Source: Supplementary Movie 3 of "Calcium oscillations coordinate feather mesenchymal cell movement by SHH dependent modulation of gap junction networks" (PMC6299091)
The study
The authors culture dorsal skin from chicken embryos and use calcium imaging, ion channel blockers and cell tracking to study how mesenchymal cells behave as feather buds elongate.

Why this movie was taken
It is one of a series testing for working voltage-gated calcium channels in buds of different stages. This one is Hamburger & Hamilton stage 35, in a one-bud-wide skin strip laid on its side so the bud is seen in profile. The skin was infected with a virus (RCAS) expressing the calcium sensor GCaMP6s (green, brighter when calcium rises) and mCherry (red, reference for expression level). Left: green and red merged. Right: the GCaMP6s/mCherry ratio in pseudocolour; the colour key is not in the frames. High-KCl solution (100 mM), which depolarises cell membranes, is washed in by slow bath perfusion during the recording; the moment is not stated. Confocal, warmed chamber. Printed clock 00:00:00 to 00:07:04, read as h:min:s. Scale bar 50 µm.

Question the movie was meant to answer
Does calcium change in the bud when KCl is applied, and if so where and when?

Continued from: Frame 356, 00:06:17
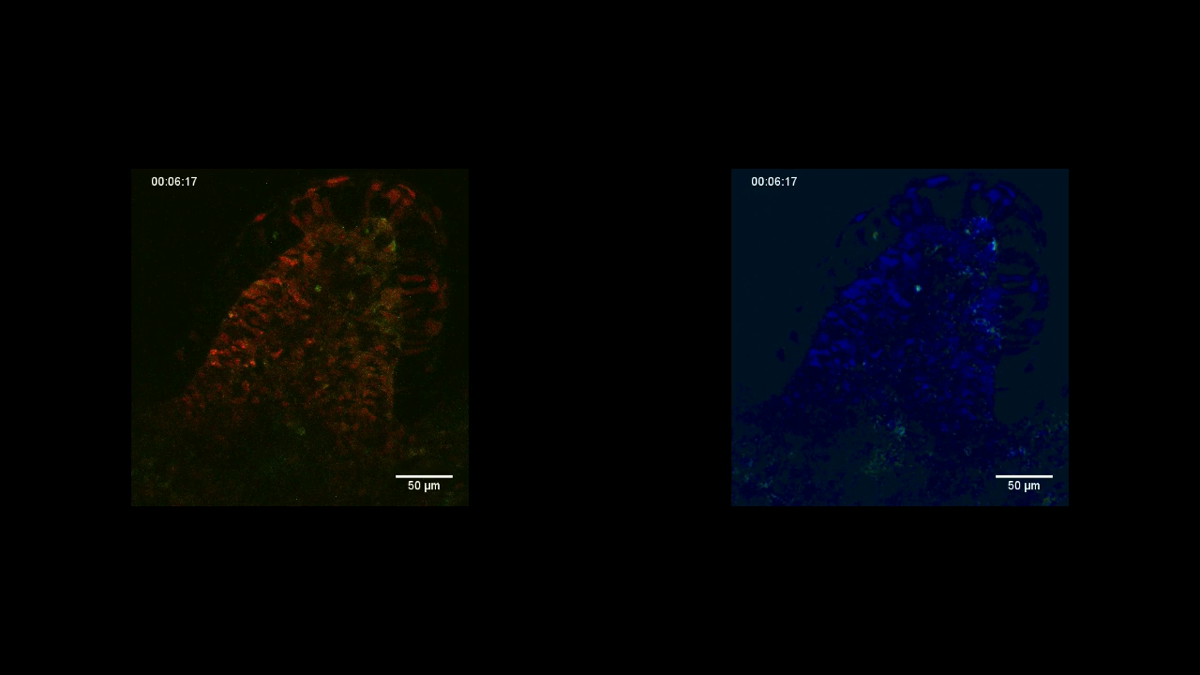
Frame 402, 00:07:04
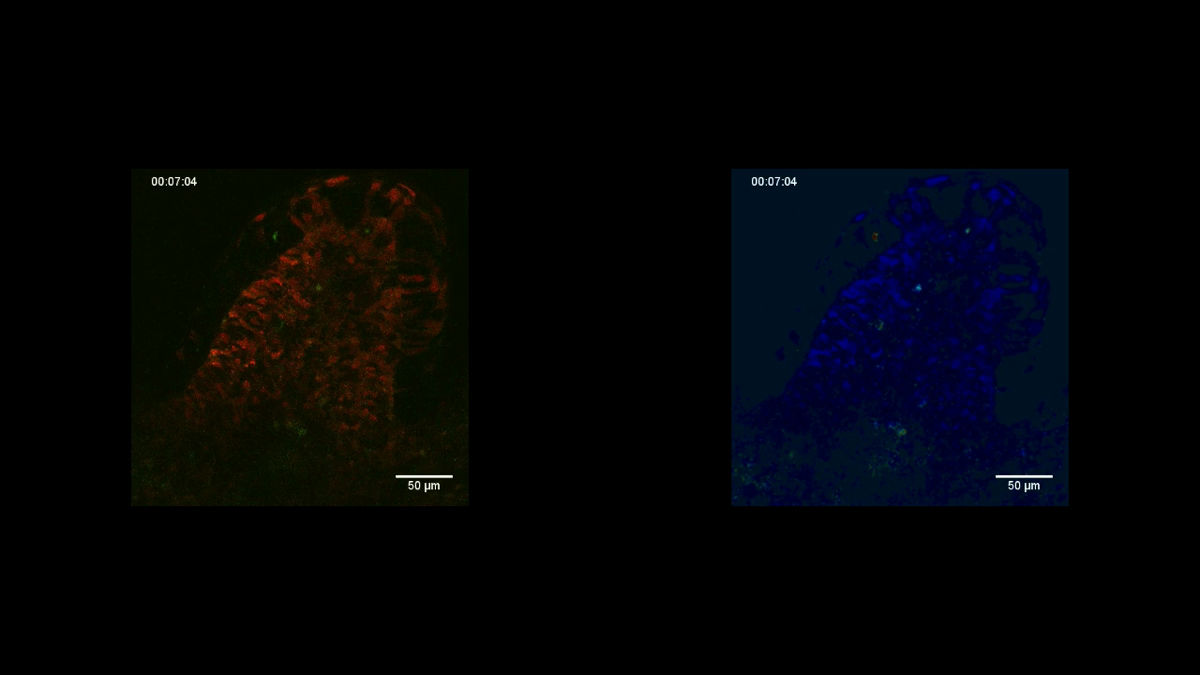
The mesenchyme finishes its recovery, and the bud is back at resting calcium. The last raised points on the posterior margin fade between 6:17 and 6:33 and do not return, and GCaMP6s there gives way to the mCherry reference. The persistently high core cell and the compact spot near the tip roughly keep their ratios over those seconds, and the epithelium has lost only about 15% of its GCaMP6s since before KCl, so focal drift or bleaching explains little of the mesenchyme's several-fold fall. Full reversal indicates that these cells survived depolarisation and cleared their load, probably with channels closed by washout.

Sparse flickers, an anterior-edge spot around 6:48–6:55 and an anterior-core patch at 7:04, resemble the weak activity before KCl. The anterior epithelial spot wavers, then strengthens from 6:48 with brighter GCaMP6s, yet its neighbours stay low, so local activity or damage remains likelier than a delayed KCl response.

Overall, KCl raised calcium transiently along most of the bud mesenchyme, about four-fold in ratio on the anterior side and six- to seven-fold on the posterior margin. That fits functional voltage-gated channels in both halves, with a stronger posterior response, though without a blocker here, store release could also contribute.

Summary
The feather bud has an epithelial sheet around a mesenchymal core. Resting cells keep cytosolic calcium low; high KCl depolarises them, and any functional voltage-gated calcium channels should open and raise GCaMP6s against mCherry. From 0:00 to about 2:50 the bud stayed near rest, with a slow downward drift and scattered flickers, including one anterior core cell that fired repeatedly; the KCl label came on at 2:00. The lag of nearly a minute probably reflects slow potassium delivery. A shared mesenchymal rise began at 2:51–2:57, reaching half-height first on the anterior flank and mid-core (about 3:00–3:03), then the posterior margin (about 3:06) and last the upper core (about 3:10). Calcium rose about four-fold in ratio anteriorly, peaking near 3:22, and six- to seven-fold along the steep, probably posterior margin, peaking at 3:28–3:35. Anterior and lower posterior cells were already falling by 3:48, before the label went off between 4:00 and 4:04, so channel inactivation and continued pumping probably began the fall, with washout perhaps contributing later. Anterior cells were half recovered by about 4:10, the upper posterior margin by 4:32 and the cells under the tip by 4:57; the mesenchyme was near baseline by about 6:33. The epithelium showed no coordinated response.

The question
Yes: calcium rises after KCl is applied, along most of the bud mesenchyme and strongest in its probable posterior part. It starts at 2:51–2:57, is near its height at 3:22–3:38 and reverses by about 6:33. The 0:00, 3:00, 3:26, 4:23 and 7:04 frames show this sequence, and GCaMP6s itself brightens, so the ratio change is not just dim mCherry. The movie answers whether, where and when clearly, though exact potassium arrival at the cells is unknown. It cannot by itself show that voltage-gated channels are responsible, since it has no blocker or osmotic control. Companion movies at this stage help: an untreated explant bud rises several-fold in KCl, whereas one pretreated with the channel blocker nifedipine rises much less, which supports channel entry. A bud in the gap-junction blocker carbenoxolone also barely responds, so coupling may help spread depolarisation, but in retinal cells carbenoxolone probably blocks L-type channels as well (PMC3146487). Store release could still add to the rise. It is one bud.

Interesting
First, the response is graded, not confined: all regions of mesenchyme join, but posterior cells rise most. In the companion stage 34 bud the rise was largely limited to the posterior rim, so competence may spread along the bud as it ages. Posterior cells did not rise first, so early potassium arrival does not explain their larger response; more channels, greater excitability or weaker buffering could. I am confident of the bias, less of its cause or the axis, which I inferred from bud shape. Marking the axis, repeating across stages and mapping channel transcripts would test this.

Second, anterior cells recover while KCl is still marked on, whereas cells under the tip hold until about the time the label goes off. Load alone does not explain this, because the upper posterior margin rose as far yet fell sooner. Channel inactivation or calcium clearance may differ across the bud. Confidence is moderate. Longer KCl steps, patch clamp, and pump or store inhibitors would separate these.

Third, the epithelium stays low despite mCherry and its exposed position. It may have few functional channels, or channels already inactivated at rest. Confidence is good for the silence, moderate for the explanation. An ionophore would check that its GCaMP6s works; layer-specific expression and recordings would test for channels.

